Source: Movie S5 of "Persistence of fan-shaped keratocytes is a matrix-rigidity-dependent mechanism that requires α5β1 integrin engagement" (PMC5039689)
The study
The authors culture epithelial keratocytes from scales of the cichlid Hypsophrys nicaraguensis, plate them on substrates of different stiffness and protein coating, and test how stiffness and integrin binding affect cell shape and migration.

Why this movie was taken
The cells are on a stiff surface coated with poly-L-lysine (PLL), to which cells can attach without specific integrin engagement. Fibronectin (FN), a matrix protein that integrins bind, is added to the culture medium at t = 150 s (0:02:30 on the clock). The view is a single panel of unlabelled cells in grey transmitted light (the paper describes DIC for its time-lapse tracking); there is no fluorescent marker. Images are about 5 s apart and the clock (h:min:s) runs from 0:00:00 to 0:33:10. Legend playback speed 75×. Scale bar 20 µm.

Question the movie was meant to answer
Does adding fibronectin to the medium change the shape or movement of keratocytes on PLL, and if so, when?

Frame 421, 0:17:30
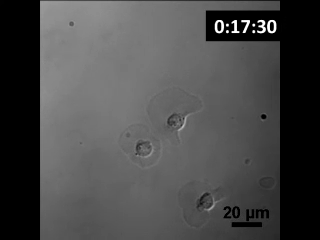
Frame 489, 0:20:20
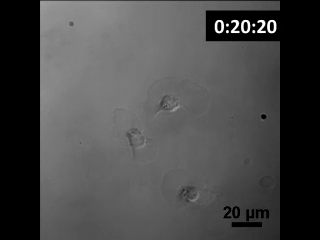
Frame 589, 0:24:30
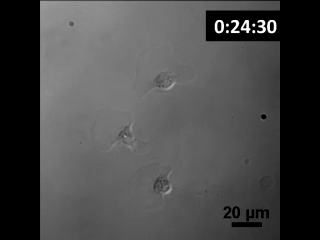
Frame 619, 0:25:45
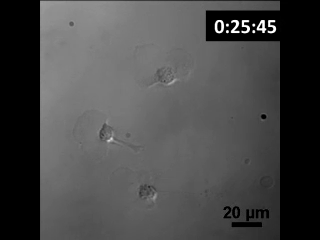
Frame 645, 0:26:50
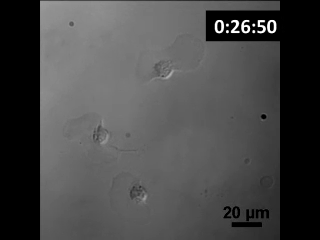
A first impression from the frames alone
The two front lobes trade dominance on a roughly 3 to 4 minute rhythm while the body advances steadily. Seen: in the sampled frames the outer lobe is large near 0:17:00, 0:19:50-0:20:20, 0:22:40-0:23:40, 0:26:30-0:27:30 and 0:30:15. It is small or folded near 0:18:30, 0:24:30-0:25:10, 0:28:20-0:29:10 and 0:31:15-0:31:40. The main fan is often largest when the outer lobe is small. The body keeps one general course and wobbles sideways by only a few micrometres. Known: keratocytes can show bipedal lateral oscillations, and very adhesive surfaces give protrusion waves every 100-400 s (PMC3086868, cited in the notes). Inference: two coupled lobes may form an antiphase oscillator, with membrane tension, a shared actin pool or adhesion maturation as the delay. The earlier notes describe the swaps one by one but not a common period. Only about four to five cycles in one cell are available.

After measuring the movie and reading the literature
One crawling cell's two front lobes alternate rhythmically
After fibronectin is added, one of three fish skin cells crawls forward while the left and right halves of its leading edge grow and shrink in alternation about every three to four minutes, a rhythm close to protrusion waves already described in these cells on very sticky surfaces.

The rhythm is real, but it is clear in one of three cells and nothing in the movie tests its cause. Fish keratocytes usually glide with one smooth fan. Here the cell that starts rightmost polarises after fibronectin is added and climbs the field with a two-lobed front.

The first reader proposed that the lobes alternate every 3 to 4 minutes. An edge trace without hand guidance confirms it: correlation -0.84 over 15-33 min, periods 3.74 and 3.56 min, five outer and five main-fan maxima. Replacing the body track by a smooth cubic leaves -0.83, so body wobble does not create it. An earlier anchored trace gave -0.88, but its anchors encode the alternation. Both lobes are plain by eye. Intervals drift from about 3 to 4 min, and the main fan oscillates before the outer lobe appears near 15 min.

Several results count against a broader claim. The same tracer finds no regular alternation in the other two cells, although they received the same fibronectin. One shifted control position gave -0.57, though without matched periods, so a surrogate p value alone should not be trusted. Movie S1, on a fibronectin gel, shows weak alternation whose strength depends on track smoothing and which has no consistent period. The body's advance is only roughly steady, 2.3-5.6 µm/min.

The turn from shrinking to growing passes from midline to flank in 8 of 9 minima. Maxima mostly do not show this. The pattern therefore has features of both a travelling wave and two standing lobes. The outer lobe also begins about when the cell meets its neighbour, so contact may have triggered it; three more maxima of each lobe follow separation, so contact does not pace it.

The source paper reports onset of motion and rising aspect ratio, not a rhythm; Figure 4 and Figure S3 show none. The nearest paper opened reports keratocytes at high adhesion with travelling protrusion waves of 100-400 s and oscillating left-right asymmetry, its example cell moving at nearly this speed. The bipedal-locomotion paper could not be opened.

The best reading is one new example of a known kind of protrusion wave. What remains new is the near-exact antiphase of two discrete lobes in a single cell. Tension, a shared actin pool and adhesion maturation are untested. Outlining many polarised cells on PLL across fibronectin doses would show how often it recurs.

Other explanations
1. Two standing lobes competing through tension or a shared actin pool (first reader's idea): not excluded; about 30% as the coupling, and compatible with the wave class. For: r = -0.84; maxima mostly simultaneous within a lobe. Against: onset moves across angle in 8 of 9 minima.
2. Bipedal rocking of body and rear as driver: about 10%. For: known in keratocytes (cited). Against: lateral residual 1.1 µm, edge swings over 10 µm. Zero-lag asymmetry-body correlation is -0.39; extremes of 0.70 and -0.71 occur only near the edge of the lag range, so uninterpretable. Rear retraction was not measured.
3. Neighbour contact as trigger: about 15%; as pacemaker under 5%. For: the outer lobe begins near 15 min, when the cell meets its neighbour. Against pacemaker: after separation at about 20.5 min, three maxima of each lobe follow; main-fan oscillation precedes 15 min.
4. Tracking or anchoring artefact: under 3%. Anchor-free r = -0.84; cubic track r = -0.83; visible by eye. One shifted position also gave -0.57, without matched periods.
5. Repeated frames or compression: excluded as cause; keyframe pulse is about every 30 s.

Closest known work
PMC3086868 (opened) is nearest: keratocytes at high adhesion make travelling protrusion waves, period 100-400 s, with oscillating left-right asymmetry (11 high-adhesion cells in its edge-velocity analysis). Same: cell type, period, speed, asymmetry. Left as new: two discrete lobes in near antiphase on PLL with soluble fibronectin, in one cell. PMC3669322 (opened): model with rocking on adhesive stripes. PMC2849068, bipedal locomotion: not in the open collection; known only by citation. PMC3310873 (abstract only): alternating pseudopods in Dictyostelium. A recalled 2017 paper on adhesion-dependent waves was not found by search; a lead only, and it may already cover this.

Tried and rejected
Two tracers locked onto the body, the second only on the main fan after about 21-24 min; replaced by an anchor-free tracer that follows all cycles. Anchored p value: rejected as independent evidence. Lobe area: not attempted, edges too faint. Body-lateral phase: no stable relation. Alternation in the other two cells: lobe swaps seen by eye, not regular when measured. Movie S1 as a clean negative: rejected. My earlier statement that five cycles follow cell separation: wrong; three maxima per lobe do.

